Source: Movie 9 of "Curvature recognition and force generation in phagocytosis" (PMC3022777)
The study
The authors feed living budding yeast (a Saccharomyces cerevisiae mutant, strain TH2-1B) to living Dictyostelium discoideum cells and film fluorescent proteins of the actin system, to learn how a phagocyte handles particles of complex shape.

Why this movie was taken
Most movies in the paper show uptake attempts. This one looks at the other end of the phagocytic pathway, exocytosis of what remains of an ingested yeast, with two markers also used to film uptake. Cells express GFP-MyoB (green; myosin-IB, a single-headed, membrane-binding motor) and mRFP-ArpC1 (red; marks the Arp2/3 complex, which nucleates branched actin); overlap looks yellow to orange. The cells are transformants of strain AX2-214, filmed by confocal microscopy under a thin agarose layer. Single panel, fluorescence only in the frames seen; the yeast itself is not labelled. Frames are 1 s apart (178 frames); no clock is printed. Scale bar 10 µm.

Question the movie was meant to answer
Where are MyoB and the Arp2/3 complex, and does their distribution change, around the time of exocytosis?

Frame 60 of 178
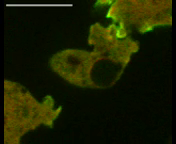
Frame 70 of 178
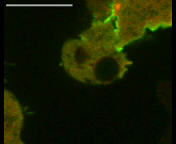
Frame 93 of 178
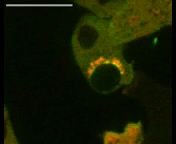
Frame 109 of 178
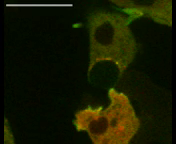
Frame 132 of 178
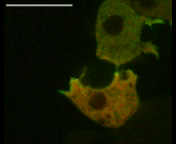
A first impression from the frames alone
MyoB and Arp2/3 reach the exocytosing vacuole in two separate pulses. Seen: a broad cap of both proteins forms from 87, peaks near 93 and is down to scattered, mainly ArpC1-rich spots by about 101-102, with the outer rim still traceable. A second, more compact burst, dominated by ArpC1, builds as the wall opens and flattens (about 108-121). Inference: the first pulse could answer an unseen fusion pore or swelling, and the second could remodel or retract the added membrane. A single coat-then-expel model does not predict the minimum between them, nor the loss of the large cap without visible expulsion. A failed first attempt followed by a successful one is another possibility.

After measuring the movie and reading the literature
Two bursts of actin machinery during one expulsion
In one filmed event, as an amoeba expelled the remains of an eaten yeast, proteins that build branched actin gathered on the vacuole, almost vanished for about ten seconds while it stayed in place, then gathered again as its outer wall broke and the pocket flattened.

The decisive tests, a marker of first opening, 3D imaging and more events, cannot be run here. What follows is one event of one, in one optical plane.

When a Dictyostelium cell has digested a yeast, it pushes the leftover out. This movie follows that with a membrane-binding myosin (MyoB) and a marker of branched-actin nucleation (ArpC1).

The two pulses are there. Both proteins build a thick cap on the inner side of the vacuole from frame 87, peak at 93, and fall to about 5% of that by 104-106. They rise again, mainly at 112-115, and fade by about 125. A fixed-box count that needs no tracking shows the same humps. A thin line remains on the wall in the gap, and a smaller third rise follows at 127-128.

One part of the description fails: the second burst is not richer in ArpC1. The marker ratio is 2.4, against 2.5 in the first.

MyoB also reaches the vacuole membrane with the first pulse. Before, ArpC1 lined the vacuole and green began a pixel farther out; afterwards the edges nearly coincide. The outer rim turns relatively green, partly because red falls. The vacuole grows from 13 to 14.5 pixels in radius, but it had measured 14 half a minute earlier, so swelling is weak evidence. Vacuole and nucleus dip together at 89-90, a likely brief shift of plane; the cap then persists and fades with a steady nucleus.

The outer rim breaks at 110-112 and the pocket flattens as the second burst grows. The exact order is not resolved.

Clarke and colleagues, with the same strain and MyoB marker, reported phagosome swelling, probably from outside fluid at first connection, and MyoB brightening of the whole phagosome at the onset of premature exocytosis. The first pulse is best read as a response to first connection and the second as remodelling of the opened pocket, at about even odds. The pore is inferred. A pre-fusion burst, a failed first fusion and out-of-plane sampling remain open, and the touching neighbour may have triggered the second burst.

The source paper mentions only the involvement of both markers; Figure 9 shows another cell. Its comparison movie, release after failed uptake, has one long accumulation and no second burst. Actin coats after pore opening, repeated flashes and repeated fusion episodes are known elsewhere. What is left as new is the timed loss and return of the coat within one phagosome expulsion: a modest extension of known behaviour.

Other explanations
1. Transient or failed first fusion, then a successful one, about 18%. For: cap lost without expulsion; kiss-and-run with actomyosin then refusion occurs in fly glands (PMC10501449). Against: no shrinkage or reversal of the MyoB-rich rim in the gap. A resealed pore would not necessarily show either.
2. Pulse 1 is a pre-fusion burst and only pulse 2 follows opening, about 20%. For: actin at cortical contact and patchy actin before exocytosis are described in PMC2796722; ArpC1 spots are already present at 64-86; the cap starts before swelling. Against: MyoB reaches the membrane with pulse 1.
3. Sampling, about 12%: a coat moving out of and back into one optical plane, or compaction of one coat. For: one plane; the shared dip of vacuole and nucleus at 89-90; large shape change at 113-116. Against: the cap fades at 94-100 with steady nuclear area; signal rises about 5-fold and peak intensity from 3.1x to 5.3x cytoplasm between 110 and 115.
4. The second burst is triggered by the neighbouring cell, which touches the vacuole from about 105 and later engulfs a round particle at the release site. Cannot be excluded as a trigger; compatible with 1 or 2 and with the main reading, so given no separate share.
5. Noise or saturation: rejected.

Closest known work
Nearest: PMC2796722 (opened), Clarke et al. 2010, same strain AX2-214, GFP-MyoB, yeast and agarose. Same: patchy actin before exocytosis, sudden swelling, MyoB on the whole phagosome at onset of premature exocytosis, immobilised phagosome. Differs: LimE instead of ArpC1; actin described on a departing vacuole. Left as new: the timed loss and return of an ArpC1-MyoB coat within one expulsion; not in the passages read, but its movies were not viewed.
PMC4686765 (opened), fly glands: pore and PIP2 first, then Arp2/3 actin and myosin, expulsion and membrane integration; one coat in the passages read.
PMC10501449 (opened), fly glands: kiss-and-run with or without actomyosin, refusion, and actin assembly then disassembly without content release.
PMC2920849 (opened), macrophages: repeated Arp2/3 actin flashes on yeast phagosomes, a flash right after permeabilisation, no regular actin pattern around expulsion.
PMC5900056 (opened): WASH- and actin-dependent exocytosis in Dictyostelium; no pulse timing in the passages read.
PMC6700138, PMC4852769 (abstracts only): actin coat after pore opening; class-1 myosins in surfactant exocytosis.

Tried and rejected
ArpC1 dominance of pulse 2: came out against (2.4 versus 2.5). Repeated or clipped frames: none found. Sustained focus drift: not supported by nuclear area, though a brief dip at 89-90 was found. Lumen intensity as a sign of opening: green 22-25 before, 20-23 after, uninformative. Swelling as strong proof of a pore: rejected, since radius was 14.0 at 52-59. A second exocytosis in S8, S4 or S10: none seen. Search for a two-phase actin response in exocytosis: nothing closer in titles and openings.

